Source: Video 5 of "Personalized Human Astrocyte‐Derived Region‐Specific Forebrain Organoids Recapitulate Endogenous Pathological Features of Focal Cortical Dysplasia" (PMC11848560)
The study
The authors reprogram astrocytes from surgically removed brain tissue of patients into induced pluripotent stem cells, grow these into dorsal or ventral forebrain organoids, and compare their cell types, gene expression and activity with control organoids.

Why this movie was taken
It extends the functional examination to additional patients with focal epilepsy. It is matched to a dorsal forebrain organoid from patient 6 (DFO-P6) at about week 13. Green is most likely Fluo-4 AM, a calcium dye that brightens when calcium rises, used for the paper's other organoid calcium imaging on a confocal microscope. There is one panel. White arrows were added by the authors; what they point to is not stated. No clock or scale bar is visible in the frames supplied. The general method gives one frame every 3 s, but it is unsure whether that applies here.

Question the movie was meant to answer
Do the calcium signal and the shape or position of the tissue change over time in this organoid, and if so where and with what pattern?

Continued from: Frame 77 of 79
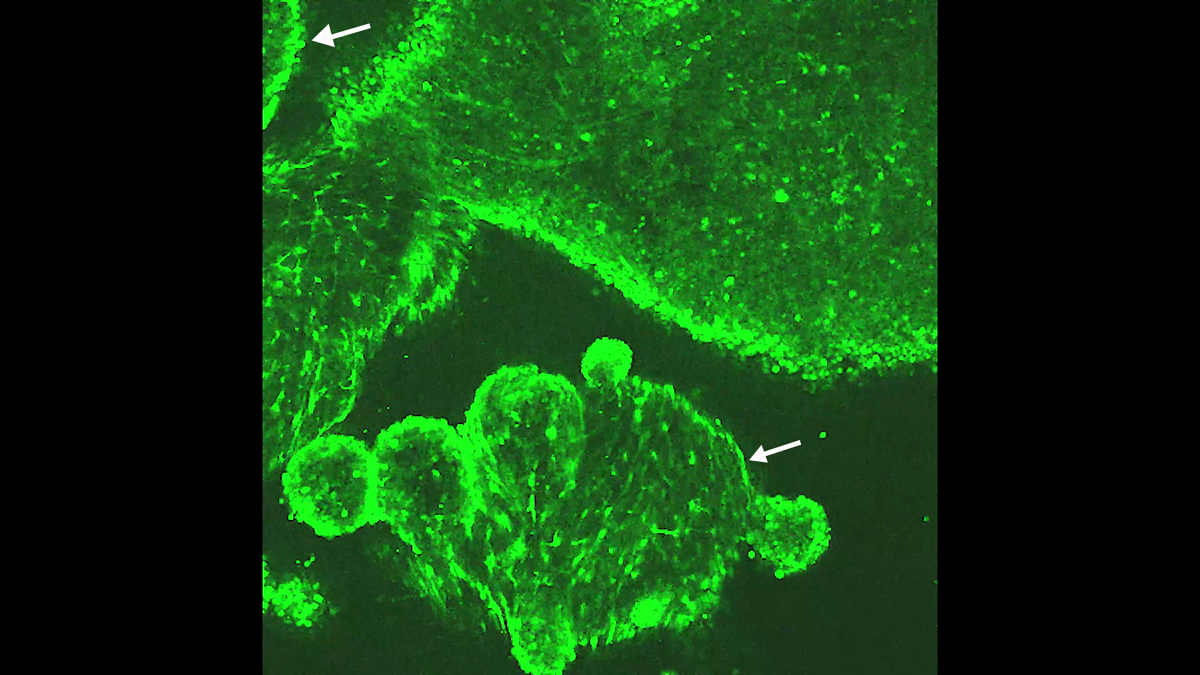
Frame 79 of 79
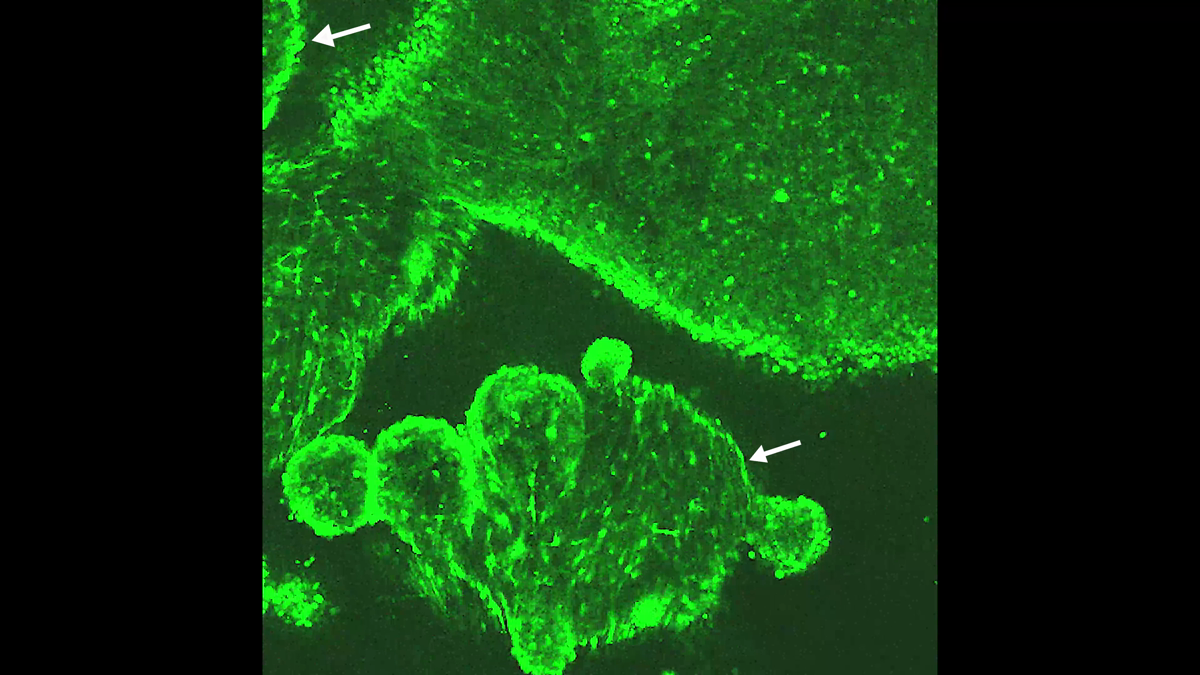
The organoid ends at mechanical rest but not in calcium silence. The bud beside the arrowed lobe flashes weakly at frame 78: its rim cells and a strand at its base brighten together for one frame and are mostly down again in the last. The layout resembles its early flashes at much lower strength, so the same coupled cells have probably kept their ability to fire, after a long pause.

The long curved processes in the main body near the bridge return to baseline in the frame after they lit. The bright cells around them stay put, so this was a brief calcium signal in the fibres and not a trend or a loss of focus.

Neither arrowed region moves, and the second twitch leads into no third one. Overall, the movie shows local calcium events in buds, lobe flank, isolated edge and single cells, plus two short, partly reversible movements. The two kinds of event coincide only once, so contraction driven by these calcium rises remains unproven.

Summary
This dorsal forebrain organoid combines a dense body of small rounded cells with lobes of aligned slender cells and round buds. Fluo-4, the probable dye, reports repeated local calcium events. The bud beside the arrowed lobe flashes as a unit at frames 5, 10–11 and 17, and weakly at 78. The isolated edge at the other arrow brightens at frames 37 and 47. Lobe flank strands and the bud's lower part light together at frame 65 and fade over about ten frames. Single cells in the main body flicker independently.

Separately, the tissue twitches twice, at frames 17 and 60, in nearly the same pattern: lobe strands and the main body's margin jump toward each other and mostly recoil within a few frames. Interiors dim slowly while a loose cluster brightens, probably bleaching plus a shifting optical section. If frames are 3 s apart, the recording lasts about 4 minutes.

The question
Yes, both change. Calcium signal changes locally, in four patterns: a coordinated bud flash with about six-frame spacing that then stops; two slower rises at the isolated edge; one paired rise in lobe flank and bud; and unsynchronized single cells. These events happen in cells that stay in place, so they are not focus effects. No wave or synchronized flash crosses the main body, although brief transients between frames could be missed.

Position changes abruptly at frames 17 and 60 in the lobe, small bud, bridge and main body's margin, while free cells largely stay still. The isolated edge creeps outward, mostly by frame 17. Two twitches 43 frames apart do not establish rhythm. Movement coincides with a bud flash at frame 17 but not at frame 60, and earlier flashes bring no movement, so a calcium trigger is not shown.

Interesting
First, the bud's cells fire in unison, repeatedly, without moving. I am confident of the flashes, not of the cells: coupled glia, progenitors, neurons or muscle-like cells could do this. In the study's paired movie, the dorsal organoid from patient 5 also shows large, repeated flashing patches, and its control shows few. Staining the same bud for GFAP, SOX2, TUBB3, smooth-muscle actin and desmin, and testing tetrodotoxin and a gap-junction blocker, would separate these.

Second, the two twitches share one geometry, which suggests sparse contraction, but a jolt to loosely attached tissue is possible. My confidence in contraction is low to moderate. In gut muscle organoids, calcium rises accompany contraction and pacemaker cells lead muscle by about 0.7 s [PMC12373395], too short to resolve if frames are seconds apart. Fast volumetric imaging with a calcium-insensitive reference dye, and blebbistatin, would test this.

Third, buds keep bright rims around sparse cores. They could be fluid-filled cysts, neuroepithelial rosettes, or solid buds with poorly stained or dying centres. The cause is uncertain because focus probably shifted. Z-stacks, ZO-1 and SOX2 staining, and a cell-death marker would separate these possibilities.

